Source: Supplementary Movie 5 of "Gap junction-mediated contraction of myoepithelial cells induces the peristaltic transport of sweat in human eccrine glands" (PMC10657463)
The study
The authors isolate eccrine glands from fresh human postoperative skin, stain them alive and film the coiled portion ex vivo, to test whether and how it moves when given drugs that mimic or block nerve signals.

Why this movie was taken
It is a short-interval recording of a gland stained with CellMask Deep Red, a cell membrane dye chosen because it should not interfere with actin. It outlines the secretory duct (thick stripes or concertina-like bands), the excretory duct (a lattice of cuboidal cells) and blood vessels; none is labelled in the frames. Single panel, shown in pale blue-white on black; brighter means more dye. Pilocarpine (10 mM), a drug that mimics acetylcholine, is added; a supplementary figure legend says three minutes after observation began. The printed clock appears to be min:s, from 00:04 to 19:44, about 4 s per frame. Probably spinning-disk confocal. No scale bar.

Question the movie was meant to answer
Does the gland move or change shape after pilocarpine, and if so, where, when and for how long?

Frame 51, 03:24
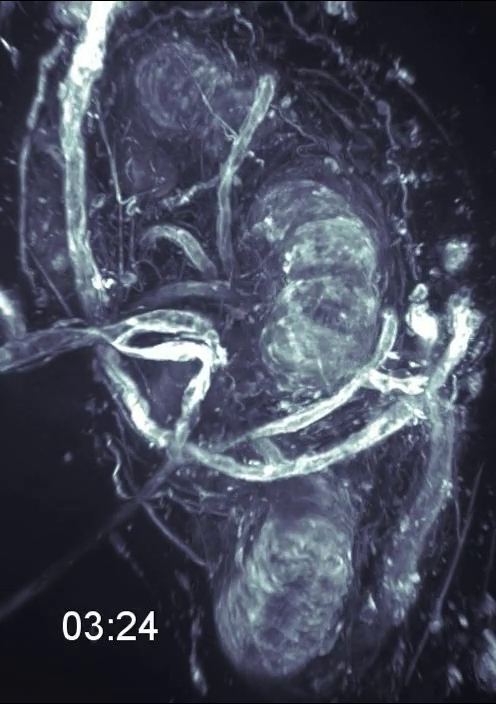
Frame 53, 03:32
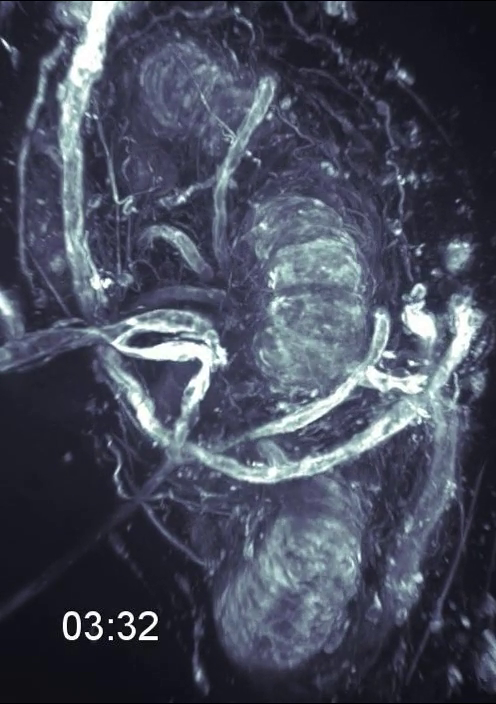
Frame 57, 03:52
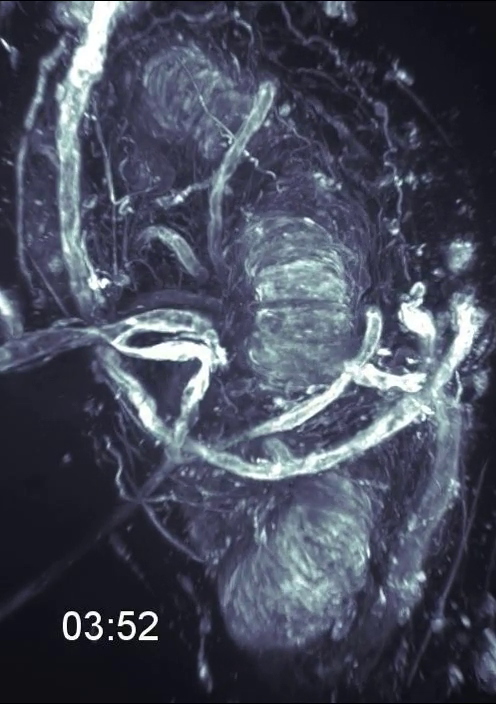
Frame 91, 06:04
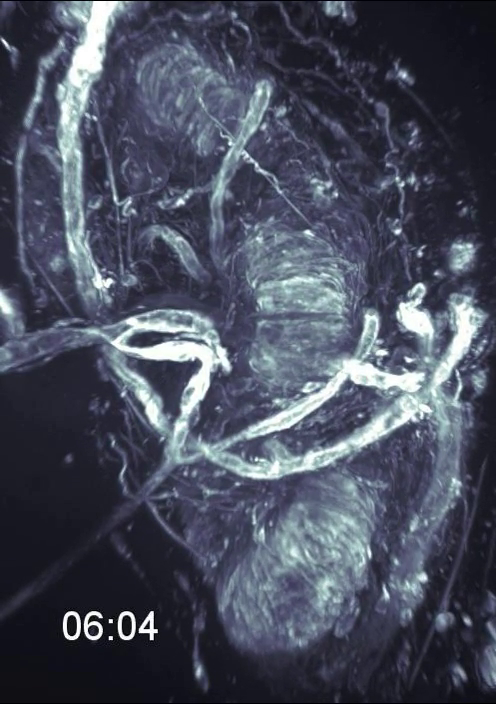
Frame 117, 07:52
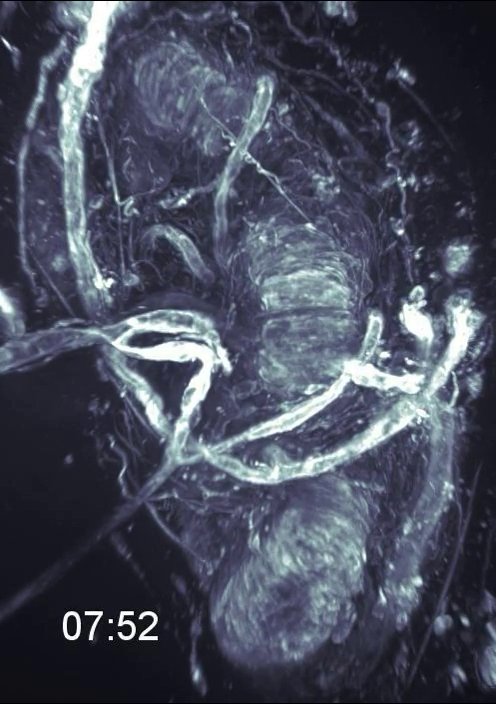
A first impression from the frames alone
Neighbouring secretory segments relax out of step under the same drug. Frames: the lower loop starts to re-extend at about 05:20 and is back to its resting reach by about 07:20. The large loop stays at its tightest until about 06:30 and needs until about 14:00 to recover most of its length. Established: muscarinic agonists contract the myoepithelial cells of isolated human secretory tubule. Inference: segments may differ in receptor number, desensitisation rate, calcium handling or tethering, so the coil may not act as one contractile unit. Staggered relaxation could shift fluid between segments. A passive alternative is that the still-tight large loop pulls the lower one out.

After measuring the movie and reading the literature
Two sweat-gland loops re-extend at different times
In one drug-stimulated human sweat gland, two loops of the secreting tube tightened together, but the lower one re-extended about two minutes ahead of its larger neighbour, for reasons the film cannot settle.

The tests that would explain this finding could not be run, and the one replication test did not support it as a general rule. What remains is a timing difference between one pair of loops in one human sweat gland.

The secreting tube is coiled, so the field shows several of its loops. After pilocarpine the two most active ones, either side of a band of vessels, tightened within the same few seconds. The lower loop drew in by about 21 pixels, paused, began to return near 05:16, was half back at 06:16 and regained its resting reach by 07:52. Measured as distances inside each loop, which movement of the whole loop cannot alter, it reached half of its return about 34 frames, a little over two minutes, before the large loop.

Two parts of the first reader's account need narrowing. The large loop's shoulder drifts until about 06:24, but most of that is bulk shift; its internal length is on a plateau. And it undoes only about 41-52% of its excursion, not most of it.

Several measurements weaken the story. The loops turn round at almost the same frame (72-76 against 76-84); only the later course differs clearly. A third of the lower tip's return is bulk shift. The middle of the lower loop still shortens while the parts nearer its tip lengthen. The loop ends rotated, with a dark core, so it regains reach and not shape.

In a second gland, movie 9, the two loops that recover do so together; other patches stay smaller. Recovery there is unequal in extent, but the order is not staggered: 0 of 1 testable movie.

Three causes remain open. Segments may relax at different rates, which I think most likely at a little under half. The lower loop may be filling: it expands in both directions and pushes its neighbours outward. Or loops rolling in a projected image may distort their lengths. Pulling by the large loop fits poorly, because it lies on the wrong side.

The paper already claims segmental contraction and shows one lumen dilating after it shrinks. Figure 4d marks both loops as deforming; Supplementary Figure 1 measures only the large one, at three times. I found no return curve for each loop there, and the passages read from a later calcium-imaging paper show only whole-coil contraction. The finding is a modest new case of the behaviour the authors propose, with its cause undecided.

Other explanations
1. Filling or swelling of the lower loop (about 30%). For: the return is a two-way expansion (tip area ratio up to 1.27), with neighbouring vessel and tissue displaced outward and a dark core opening; the paper shows a secretory lumen shrinking and then dilating beyond its start. Against or missing: no lumen could be segmented; the dark core may be tissue rotating through the projection.

2. Rolling or tilting of loops in a projected image (about 20%). For: the lower loop rotates about 10 degrees, and the large loop's halves strain in opposite senses (upper 0.76, lower 1.44 in y by the end). Against: edge, feature and flow measures give the same order, but all share the projection.

3. The tight large loop pulls the lower one out (about 4%). Against: it lies above, so tension would draw the tip up; it moves down about 4 px while the tip moves down 10-14 px. A shared downward shift explains about a third of the motion.

4. Drift, focus or bleaching (about 1%): static tissue holds within 1 px vertically and the field does not dim.

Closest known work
Nearest: PMC10657463 (source; opened). Same movie, both loops marked, segmental contraction and rebound dilation claimed. Left as new: a return time course for two named loops, in one gland.

PMC12061121 (opened, matching passages): muscarinic calcium response and persistent whole-coil contraction in human and rat sweat glands; neighbouring loops not compared in the passages read.

PMC6028591 (opened, matching passages): lacrimal acinus size after oxytocin against vehicle; no relaxation timing in the passages read.

PMC5479532 (human sweat gland anatomy): search result only, not opened.

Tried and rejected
Drift, focus and bleaching. Pulling by the large loop. My own earlier reading that the large loop keeps tightening until 06:24 and so later than the paper's 5'12": withdrawn, because most of that movement is bulk shift. Counting movie 9 as a repeat of the stagger: withdrawn, because its recovering loops are in step. Left-edge thresholds at rows 580 and 620 hit the search limit and are unused. Upper-left loop: half-return near frame 148 but poorly defined turn-round (84-104), and its size begins to grow from frame 72, so it supports neither side. Four literature searches found no loop-by-loop relaxation in sweat glands.

